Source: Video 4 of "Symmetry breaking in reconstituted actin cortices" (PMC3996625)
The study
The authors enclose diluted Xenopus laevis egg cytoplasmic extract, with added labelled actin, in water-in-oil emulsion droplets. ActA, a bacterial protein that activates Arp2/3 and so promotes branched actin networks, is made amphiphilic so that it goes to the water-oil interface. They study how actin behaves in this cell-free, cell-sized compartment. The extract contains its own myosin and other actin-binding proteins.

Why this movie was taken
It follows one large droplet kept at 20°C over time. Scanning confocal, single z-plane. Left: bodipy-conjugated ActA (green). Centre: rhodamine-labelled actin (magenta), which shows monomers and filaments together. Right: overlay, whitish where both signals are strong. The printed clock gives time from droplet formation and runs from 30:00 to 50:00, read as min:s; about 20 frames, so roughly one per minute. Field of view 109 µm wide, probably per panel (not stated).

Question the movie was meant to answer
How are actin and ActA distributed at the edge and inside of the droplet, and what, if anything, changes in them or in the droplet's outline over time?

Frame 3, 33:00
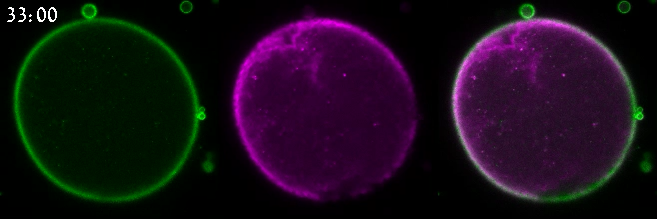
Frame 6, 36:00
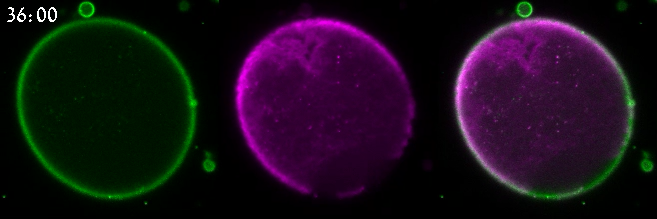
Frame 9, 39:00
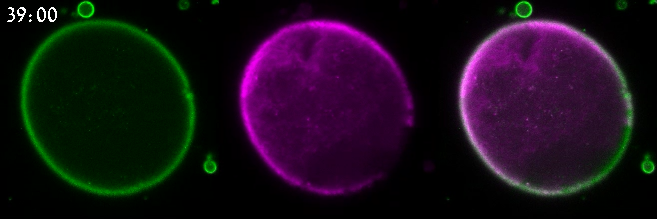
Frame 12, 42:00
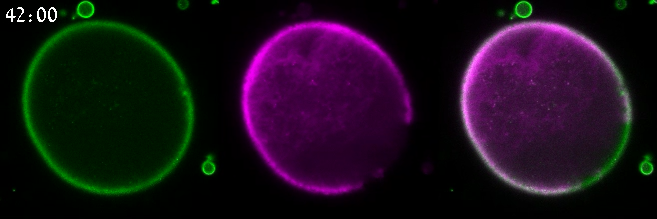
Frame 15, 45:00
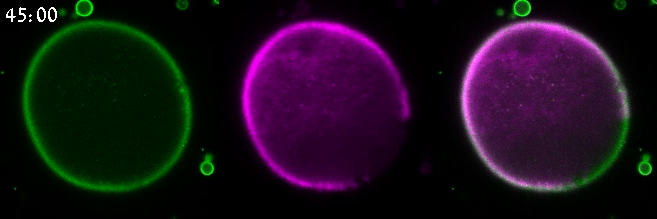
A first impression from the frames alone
The weak gap edge refills, tears and refills again, like a slow stick-slip or relaxation cycle. Seen: the bare arc forms by 36 min, is thinly refilled by 39, beads and breaks at 40-42, loses its fragment by 45, extends again by 47-48, and is split by a widening notch at 49-50, while the cortex behind keeps moving capward. Inference: new cortex may assemble on exposed ActA until contractile pull exceeds its strength, tear, and expose ActA again. The two refills are roughly 9 min apart, but two rounds do not prove periodicity. Known: comet- and wave-like instabilities occur where assembly competes with contraction or disassembly. An edge that tears and rebuilds beside a persistent cap is not explained by the background.

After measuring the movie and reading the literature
Torn droplet cortex regrows and fails again
In one cell-sized frog-extract droplet, the bare stretch of edge left when the actin layer peeled away grew a new actin layer within minutes, and part of that replacement layer later thinned and came away from the edge again nearby.

What cannot be tested comes first: this is one droplet, one plane, one frame per minute, with nothing perturbed. Cause and periodicity are therefore open.

At 32 min the cortex has peeled inward at the lower right of a droplet whose actin is drawing into a cap, and a bare arc opens with ActA still on it. Measured round the rim, the bare arc reaches 65° at 35 min, shrinks to 40° at 39 min, widens to 66° at 46 min, narrows to 46° at 49 min and widens again at 50 min. The signals are many times the noise of a steadily bare arc. The alternation is real.

The details change the story. The first refill appears at 36 min as an island inside the bare arc, then joins the old edge. Faint remnants lay near there at 34-35 min, so it may be seeded by old cortex. Its thin far end breaks at 41-42 min; the freed piece is not lost by 45 min but drifts capward, and the second growth appears at and beyond it. From 43 min the regrown cortex near 90° thins, and at 48-49 min actin there lies 1.9 and 2.5 µm inside an ActA rim that has not moved. At 50 min the offset is 4.0 µm, but actin at the centre is too faint to tell peeling from rupture.

Is this stick-slip? The weak flank moves capward in 18 of 18 intervals, about 1.5 µm/min on average, while the opposite flank moves the other way. Flow is slow in the first refill and bursts at the first break, as stick-slip predicts; at the second failure it slows almost to a stop, which stick-slip does not predict, and which also weakens any claim that pull alone opened the notch. Two unlike failures define no period. The simpler reading is steady regrowth on exposed ActA, drawn toward the cap and failing where weak.

Section area falls 19% after frame 2, smoothly. That does not suit two reversals of the gap, though out-of-plane patches remain possible. Video 2 shows patches renewing in its bare zone but no second detachment; Video 3 is too short.

The source paper reports detachment and healing for this movie, showing 30', 32' and 39'. In the passages read it does not follow the later failure. Repeated, non-periodic detachment in actomyosin droplets and periodic boundary waves in extract droplets are in print. What is left is one event of regrown cortex failing again: a modest case of a known kind.

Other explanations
1. Stick-slip or relaxation cycle (first reader): about 15%. For: two closures and openings; slow flow in the first refill (1.0-2.1°/min), fast (4.1) at the 41-42 min break. Against: the second failure has no burst (1.9, 1.5, 0.4°/min), the failures differ in kind and place, actin at 85-95° declines gradually from 43 min, and the record ends as the second opens.

2. Focal-plane or size drift as main cause: about 10%. For: section area falls 25,756 to 20,880 px from frame 2 to 20, so plane or droplet does change. Against: the fall is smooth and 88% complete by frame 12, while the gap reverses twice. A patch sliding into plane could still make the island at 36 min; not testable in one plane.

3. Old cortex sliding in from the cap: under 5%. The island is isolated and flow on this flank is capward.

4. ActA loss and return: under 5% (93-116 at 45-95°).

5. Display artefact: under 3%. Consecutive frames differ (2.0-7.3) and the actin panel is not clipped in the frames checked.

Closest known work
NEAREST: PMC3996625 (source; passages and figures opened). Same droplet, detachment and regrowth reported once. Left as new: failure of the regrown cortex, once in one droplet.

PMC4709586 (passages opened): actomyosin droplet interfaces repeatedly dent and restore as bundles contract and detach; Poisson, explicitly non-periodic, with 'small stick-slip type deviations'. Differs: seconds not minutes, interface deforms, bulk asters, no ActA cortex regrowing. Repeated detachment itself is therefore not new.

PMC7295813 (passages opened): Xenopus extract droplets; new actin near the boundary contracts inward as waves, period about 46 s, over 90 min. Differs: regular bulk waves, about ten times faster.

PMC12139798 (passages opened): liposome cortex fails by 'detachment' or 'rupture'; same two modes, no repeated regrowth in passages read.

PMC6080608 (review, passages opened): blebs rebuild cortex de novo. PMC13639344 (passages opened): review of extract droplets; nothing matching found.

PMC7173961, PMC7349012: search results only. PMC2064524 (Charras 2006): not available. Paluch 2005 on cortical breakage and oscillation: from memory, not found by search, so not tested.

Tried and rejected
Stick-slip: texture correlation; 1 of 2 failures coincides with a flow burst, the other with near-stopping, so not supported as a cycle, not excluded. Rotation: flanks move oppositely. Focus or size: smooth fall in area. ActA depletion: not seen. Loss of the fragment by 45 min: rejected, followed to 48 min. Period: two unlike rounds, not computed. Detachment detector: finds the plain top detachment in frame 1; none in frames 8-10, but it also flags two cap bins in frame 11, the loose fragment in frame 12 and one bin near 75° in frames 15-16 at barely above threshold, so single hits are not trusted. Offsets near -7 µm in bare arcs are interior signal or fragment-side artefacts and were not used.

